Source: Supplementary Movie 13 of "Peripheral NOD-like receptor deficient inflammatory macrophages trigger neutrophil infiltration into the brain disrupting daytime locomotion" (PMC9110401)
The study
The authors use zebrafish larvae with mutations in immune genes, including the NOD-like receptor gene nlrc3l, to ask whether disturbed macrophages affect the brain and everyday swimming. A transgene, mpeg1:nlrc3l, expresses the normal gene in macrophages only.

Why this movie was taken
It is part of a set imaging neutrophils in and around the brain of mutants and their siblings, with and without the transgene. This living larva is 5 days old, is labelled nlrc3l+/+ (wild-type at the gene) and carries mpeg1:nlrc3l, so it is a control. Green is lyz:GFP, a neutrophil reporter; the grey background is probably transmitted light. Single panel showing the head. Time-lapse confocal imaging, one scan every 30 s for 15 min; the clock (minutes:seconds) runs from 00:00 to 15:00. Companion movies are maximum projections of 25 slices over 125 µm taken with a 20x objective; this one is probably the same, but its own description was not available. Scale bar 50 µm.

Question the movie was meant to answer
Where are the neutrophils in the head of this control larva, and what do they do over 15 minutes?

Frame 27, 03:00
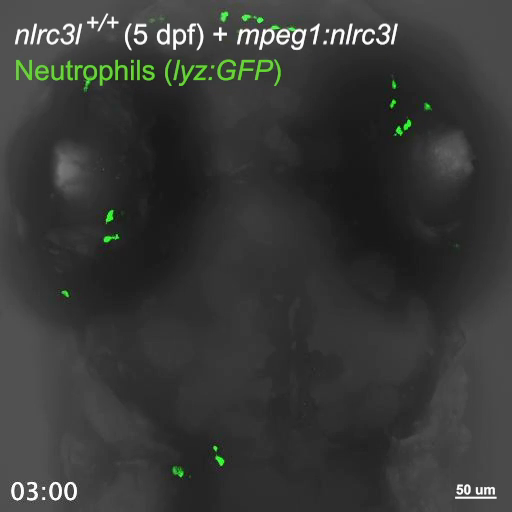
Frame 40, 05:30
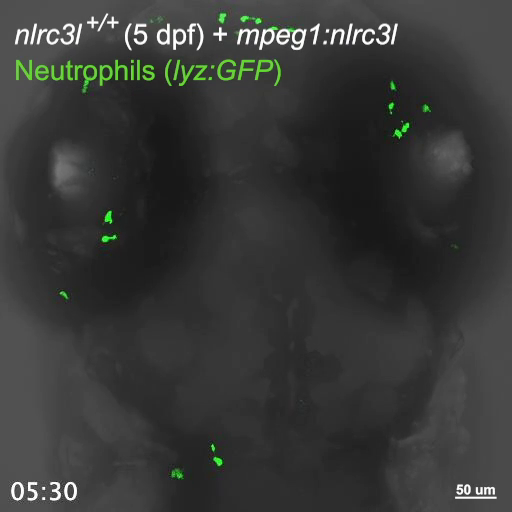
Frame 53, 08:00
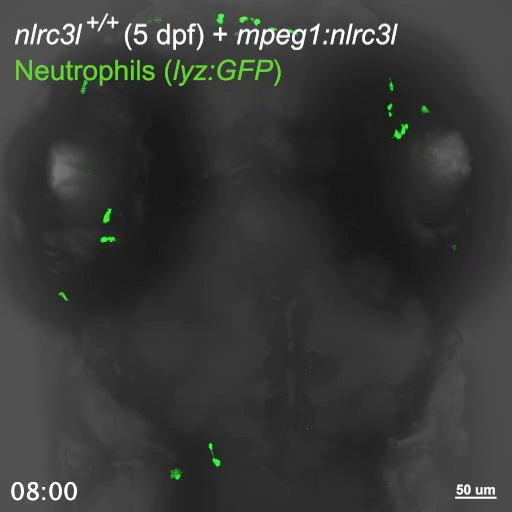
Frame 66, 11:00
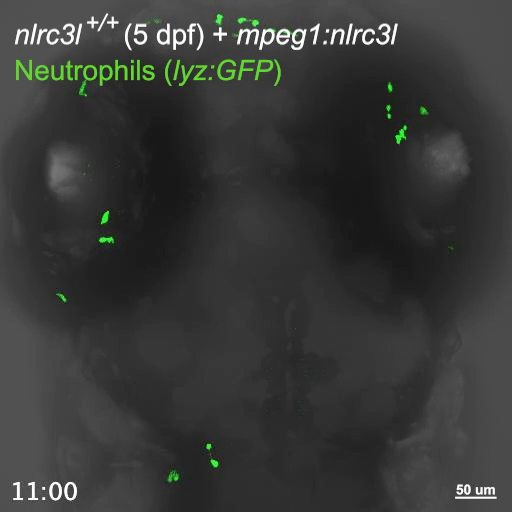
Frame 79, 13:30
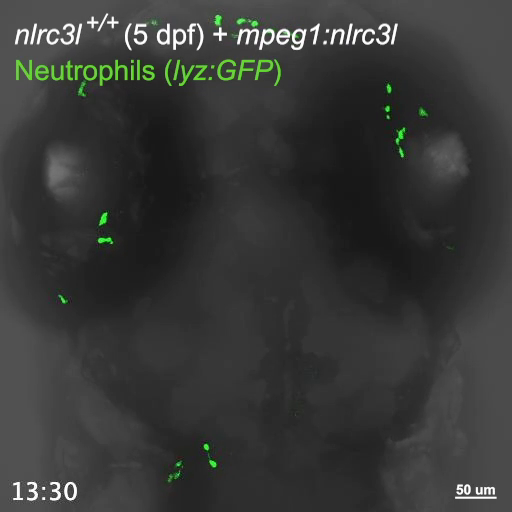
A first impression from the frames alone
A dumbbell-shaped neutrophil seems to transfer its contents through a narrow strand in pulses while both ends stay held. Seen: a strand first shows at about 01:30. It is bright at 06:00-07:00, thin at 08:00-11:00, bright again at 11:30-12:30, then faint. The bulbs move apart early and then keep nearly the same spacing. The earlier notes measured the forward bulb's share of signal rising from about a quarter to two fifths, with the total roughly level. Inference: one neutrophil squeezes cytoplasm through a constriction in steps, without freeing its rear. Neutrophils are known to pass tight gaps with the nucleus as the limiting part, so a nucleus held in the rear bulb could explain the long hold. Pulsed transfer with both ends fixed for several minutes is less expected than a single squeeze. Two touching cells with coincidental brightness changes remain possible.

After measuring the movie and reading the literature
Linked neutrophil lobes trade brightness; pulses unproven
In one control zebrafish larva, one two-lobed object that is probably a single white blood cell shows a thread between its lobes that is clearly bright in only 5 of 31 scans, while the smaller lobe brightens and the larger dims over 15 minutes; flow through the thread, and its pulsing, are not shown.

Neutrophils crawl by pushing cytoplasm forward and dragging a bulky rear. The question is whether one cell beside the hindbrain of a control larva passes its contents along a thread in pulses. The deciding tests, separate z-slices, nuclear and membrane labels and bleaching of one lobe, cannot be run on this movie, and the pulse timing test that could be run was inconsistent.

What is seen concerns 1 object in 1 larva. The file holds 31 real scans. The thread is clearly bright in 5 of them, at 06:00, 07:00 and 11:30-12:30, and nearly absent at 08:30-11:00. Lines beside the object never exceed 5 units, against 76 and 58 in the thread. The earlier thread at 01:30 is marginal. The forward lobe's share of signal rises from 0.26 to 0.43, and nearly as much when most of the thread is left out. The lobes part during the first episode and then stay 21-23 um apart.

One stretched neutrophil is the best reading, at about 65%. The whole object matches the signal and area of left-eye objects taken as single neutrophils, and the forward lobe starts very small. But dimmer objects exist, so each late lobe could also be a cell, and in companion movies bright bridges join cells that later separate. Other objects also change brightness with no transfer: a nearby cell loses about 29% and the right-eye group gains about 50%. The rear lobe even brightens during the second episode. Net transfer is therefore likely, not proven.

Pulsing is weaker. Timing tests give p from 0.03 to 0.93 depending on threshold and measure, and at the strictest threshold the forward lobe gains no faster when the thread is bright. Share fits a steady ramp as well as steps or better, although each lobe's raw signal favours steps. A thread that fills may be a protrusion reaching out and withdrawing. A constriction and a held nucleus are untested.

The full event was seen in 0 of 5 other movies as far as they were viewed; two-lobed objects occur in 2 of 3 same-format movies, and a Movie 12 cell becomes a dumbbell briefly. The paper, including Fig. 7, counts cells and does not discuss this shape in the parts read. The nearest opened paper describes a cytoplasmic protrusion ahead of a rear nucleus in larval zebrafish neutrophils. What remains new is one long-held dumbbell with two thread episodes, which most likely belongs with known squeezing or competing protrusions.

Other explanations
1. Two touching neutrophils with a protrusion between them (about 22%). For: in Movie 8 two separate cells join by a long bridge and part; in Movie 9 a pair links, parts and links again; late bulbs are each as bright as the dimmer objects. Against: total fits one left-eye neutrophil, and the first forward bulb is very small.
2. Depth, attenuation or bleaching changes as the whole cause (about 13%). For: comparable changes in other objects; forward peak rises from 109-160 before 07:30 to 180-189 late, with rear peak near 200 until a fall to 176; background drift is uneven. Against: projection of 25 slices over 125 um makes focus less important, uniform change cannot move two lobes oppositely, and the bright strand comes and goes. The stack is not available.
3. Ordinary protrusion and withdrawal within one cell, no constriction: included in the best explanation and not separable; a Movie 12 cell extends lobes in opposite directions.
4. Codec: rejected for the bright strand, not for faint values.

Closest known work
Nearest opened paper: PMC12140350 (passages). Same: neutrophils in larval zebrafish extend a cytoplasmic protrusion first, with the nucleus and bulky rear following. Left as new: only the long-held two-lobed shape with a strand that brightens twice, in one object; the passages read do not describe it.
PMC6391022 (abstract only): cytoplasm flows into blebs of zebrafish germ cells while cell volume is unchanged. Differs: other cell type, no distant lobe.
PMC12307229 (opened, passages): mainly dendritic cells in vitro; nucleus behind, central actin; Dock8-/- cells entangle and fragment.
PMC9225946 (opened, passages) and PMC7753044 (opened, passages): passages found do not describe this.
PMC10431918 (abstract only): CD31 signalling and uropod detachment in extravasating neutrophils; relevant to a held rear.

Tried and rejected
Pulse timing (circular shift): whole-cut share p = 0.067, 0.067, 0.100, 0.067 at strand thresholds 20, 25, 30, 50; disk share p = 0.033, 0.033, 0.300, 0.833; forward disk p = 0.033, 0.033, 0.067, 0.933; rear disk p = 0.100, 0.100, 0.900, 0.567. At the strictest threshold forward gain is no larger when the strand is bright (66 against 75 per scan). None is corrected for multiple tests. Share against strand correlation: Spearman 0.28, p = 0.13; Pearson 0.31, p = 0.10.
Steps against ramp (AIC): cut share -228.5 against -229.2; disk share -233.8 against -238.0 (ramp better); forward signal 360.6 against 374.7 and rear signal 391.9 against 397.6 (steps better). Slopes inside plateaus are not significant (p 0.09-0.93).
Failed measures: first crop missed the object; left-eye share control did not split the pair, so there is no valid share control; box for a second pinching cell was misplaced; background registration disagreed by 0 to 8 px, so no drift-corrected bulb positions are claimed.

